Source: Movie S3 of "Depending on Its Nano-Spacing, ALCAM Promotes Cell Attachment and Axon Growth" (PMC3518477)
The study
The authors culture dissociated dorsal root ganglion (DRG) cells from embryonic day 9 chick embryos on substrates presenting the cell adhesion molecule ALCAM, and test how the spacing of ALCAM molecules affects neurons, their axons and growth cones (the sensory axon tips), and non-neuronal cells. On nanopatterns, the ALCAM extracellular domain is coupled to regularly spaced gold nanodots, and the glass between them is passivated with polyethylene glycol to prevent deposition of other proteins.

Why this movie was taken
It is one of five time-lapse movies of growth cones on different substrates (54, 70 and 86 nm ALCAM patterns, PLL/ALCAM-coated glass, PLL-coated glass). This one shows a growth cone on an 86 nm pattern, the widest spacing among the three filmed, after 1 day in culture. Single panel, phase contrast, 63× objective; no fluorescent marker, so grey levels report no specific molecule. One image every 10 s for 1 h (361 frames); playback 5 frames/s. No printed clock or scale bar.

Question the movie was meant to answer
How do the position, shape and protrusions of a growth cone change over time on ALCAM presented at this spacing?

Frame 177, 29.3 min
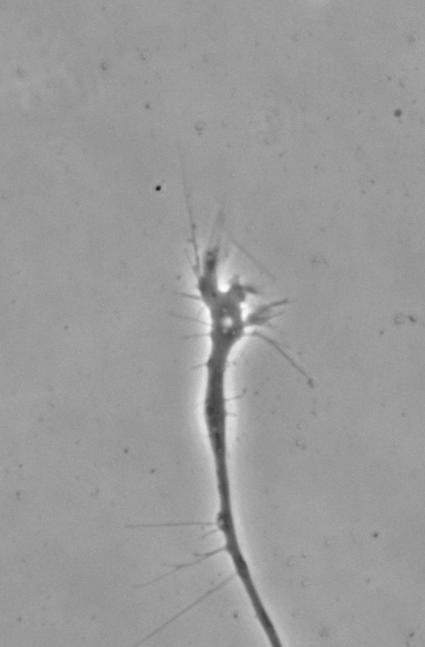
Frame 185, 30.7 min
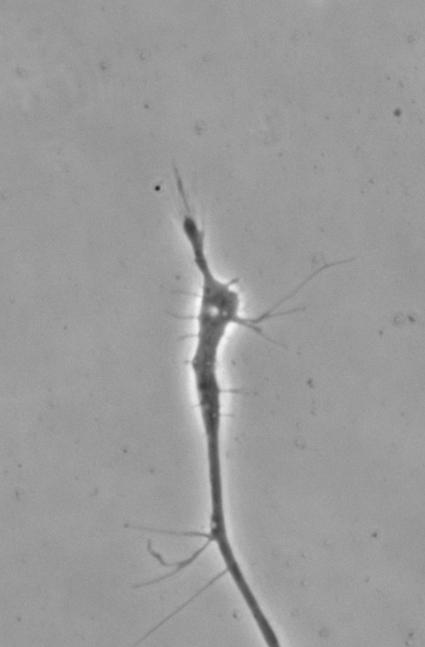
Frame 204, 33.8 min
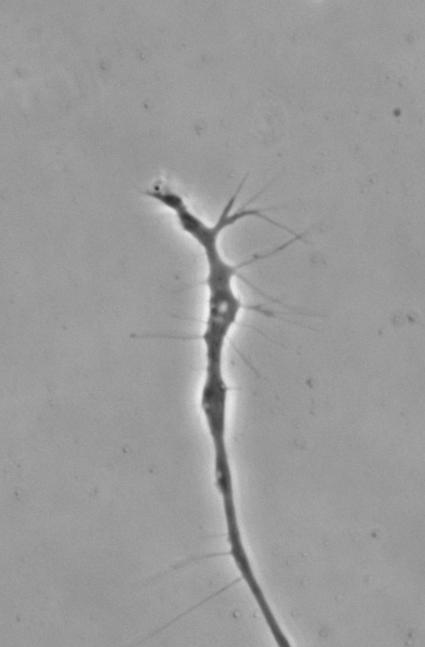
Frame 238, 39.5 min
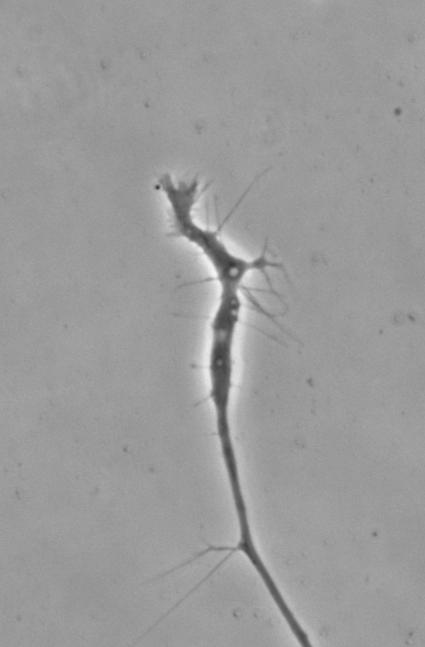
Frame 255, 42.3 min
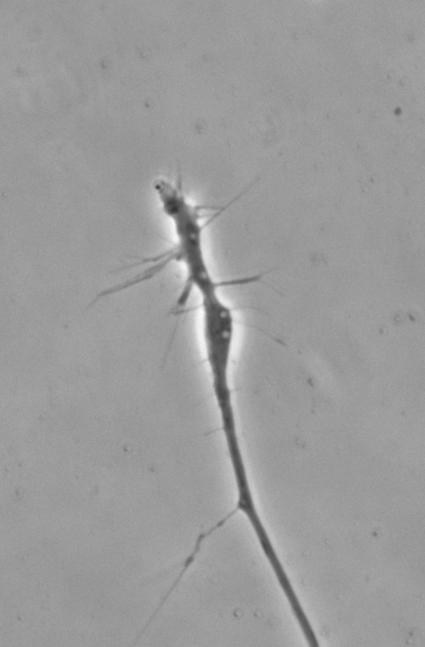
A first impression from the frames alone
The long frontal stall begins where the leading arm reaches a substrate particle, and one arm stays beside it to the end. Seen: filopodia probe near the particle from about 29 min, the arm aimed at it fills, and the tip arrives at about 33.8 min. The front then gains almost no ground until about 52.5 min, while the left tip repeatedly flares, withdraws and returns to the same spot. The particle does not visibly move relative to other background marks. Net advance resumes only through an arm on the other side. The notes treated the particle as a brief foothold and did not link it to the stall itself. Inference: a local unpatterned adhesive or obstructing spot may hold the left tip and compete with further advance, so part of the pause would not reflect the 86 nm ALCAM spacing. Coincidence remains possible, because the cone also stalled at 15-29 min well short of the particle.

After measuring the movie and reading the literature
Nerve tip stalls beside a speck, cause untested
In one movie a growing nerve tip paused for about 20 minutes as one of its arms reached a fixed speck on the glass, but it had also paused, for 12 to 17 minutes, on ground short of the speck and later moved on while still touching it, so whether the speck caused the pause cannot be told.

A chick sensory growth cone on the widest filmed ALCAM spacing advances in jumps. The first reader proposed that its second long stall begins when an arm meets a stray dark speck, which may hold it. This is one speck, one cone, one movie; the deciding test, dwell at many specks of known coating, cannot be run here.

What is seen. After removal of stage drift with nine fixed marks, the speck moves by no more than about a pixel. The leading arm closes from 40 px at frame 185 to contact at frame 204, 33.8 min. The front then stays at the speck's height (192 +/- 9 px; speck at 191) until about 53.5 min, when the right arm carries it on. The observation holds, with one correction: late in the movie the left arm's shaft lies beside the speck but its tip reaches 40 px or more past it. The thick core did move forward, so only the front stalled.

What speaks against the speck as cause. One of the two long stalls in this movie was about 95 px short of it. A 17-20 min front plateau on the 70 nm pattern had no particle at the front, by a rough measure. Contact was present in only 33% of frames in the first ten minutes, 89% later, and still 77% while the cone was advancing again. A filopodium, and later the arm, went past the speck, so simple blocking is unlikely. In S1 many particles are passed without an obvious stop, by eye.

What speaks for it. The particle stall was longer at every tolerance: 14.7 against 8.8 min, 20.5 against 11.7, 20.8 against 16.5. The front was paused in 85% of frames against 59% earlier, and the tip was more confined. In S5, on PLL, a filopodium ends on a particle and the cone base later sits there for many minutes while its front goes on; this is one encounter, judged by eye.

The paper reports stop-and-go advance of the growth cone neck, not the front, and in the text and figures I examined does not mention particles. Climbing of surface relief is known and beads coated with a related adhesion molecule engage growth cones (abstract only).

Inference: ordinary saltatory growth with arm competition about 55%, local anchoring about 30%, the rest obstacle, unseen defect or artefact. Cause, adhesion and any effect on the paper's spacing result are untested.

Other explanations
1. Local adhesive anchor (protein or debris on the speck holds one arm and competes with others): about 30%. For: protrusions end repeatedly at the particle (f220, f237, f262); longer and tighter stall than the earlier one; in S5 a filopodium ends on a particle at frame 1 and the cone base sits at it about f110-255 (by eye). Against: only 33% contact early, repeated withdrawal, advance resumes with contact still at 77%, no particle displacement above about 1 px; many particles in S1 passed without an obvious stop (by eye). Adhesion is not visible in phase contrast.
2. Mechanical obstacle: about 5%. Against: a filopodium passes over it (f220), the left arm later reaches 40 px or more past it, and S5's cone goes past its particle.
3. Unseen local pattern defect unrelated to the speck: about 5%; nothing here tests it.
4. Artefact of drift, focus or front measure: about 5%. Drift was removed and both plateaus are visible by eye. The stall is of the front only: the thick core moved from y about 305 (29 min) to about 205-228 (35-53 min).

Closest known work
Nearest opened, other than the source: PMC3765352 (opened, passages). Hippocampal growth cones meeting 100-600 nm high lines: filopodia climb in minutes, larger structures lag by hours or days. Same: protrusions pass surface relief. Differs: engineered lines, netrin stimulus, no single-particle dwell. Source PMC3518477 (opened): pauses and direction changes reported, no particle.
Abstracts only: PMC3765355 (apCAM-coated beads held in an optical trap couple to actin flow; same: adhesion ligand on a discrete bead; differs: restrained, coated); PMC4870373 (Aplysia growth cone size, growth rate and pausing; no particle); PMC3012734 (filopodia sensing nanotopography; line patterns).
Left as new: only the temporal coincidence of one stall with one stray speck on an ALCAM nanopattern. 6 searches found no paper testing this; the search is limited and classic bead papers outside the open collection were not checked.

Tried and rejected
Phase-correlation drift estimate failed on a library argument; replaced by template tracking of fixed marks. Two automatic front measures on the other movies: the first lost the cone repeatedly and was discarded; the second is used only for S2, because in S1 and S5 it latches onto fixed particles or filopodia. S1 and S5 encounters are therefore by eye. The tip-dwell map as a null for the particle is weak because its earlier peak is a side arm. The contact-versus-speed comparison is confounded by the late advance of the other arm. My first draft called the earlier stall almost as long; the band measurements do not support that wording and it was withdrawn.

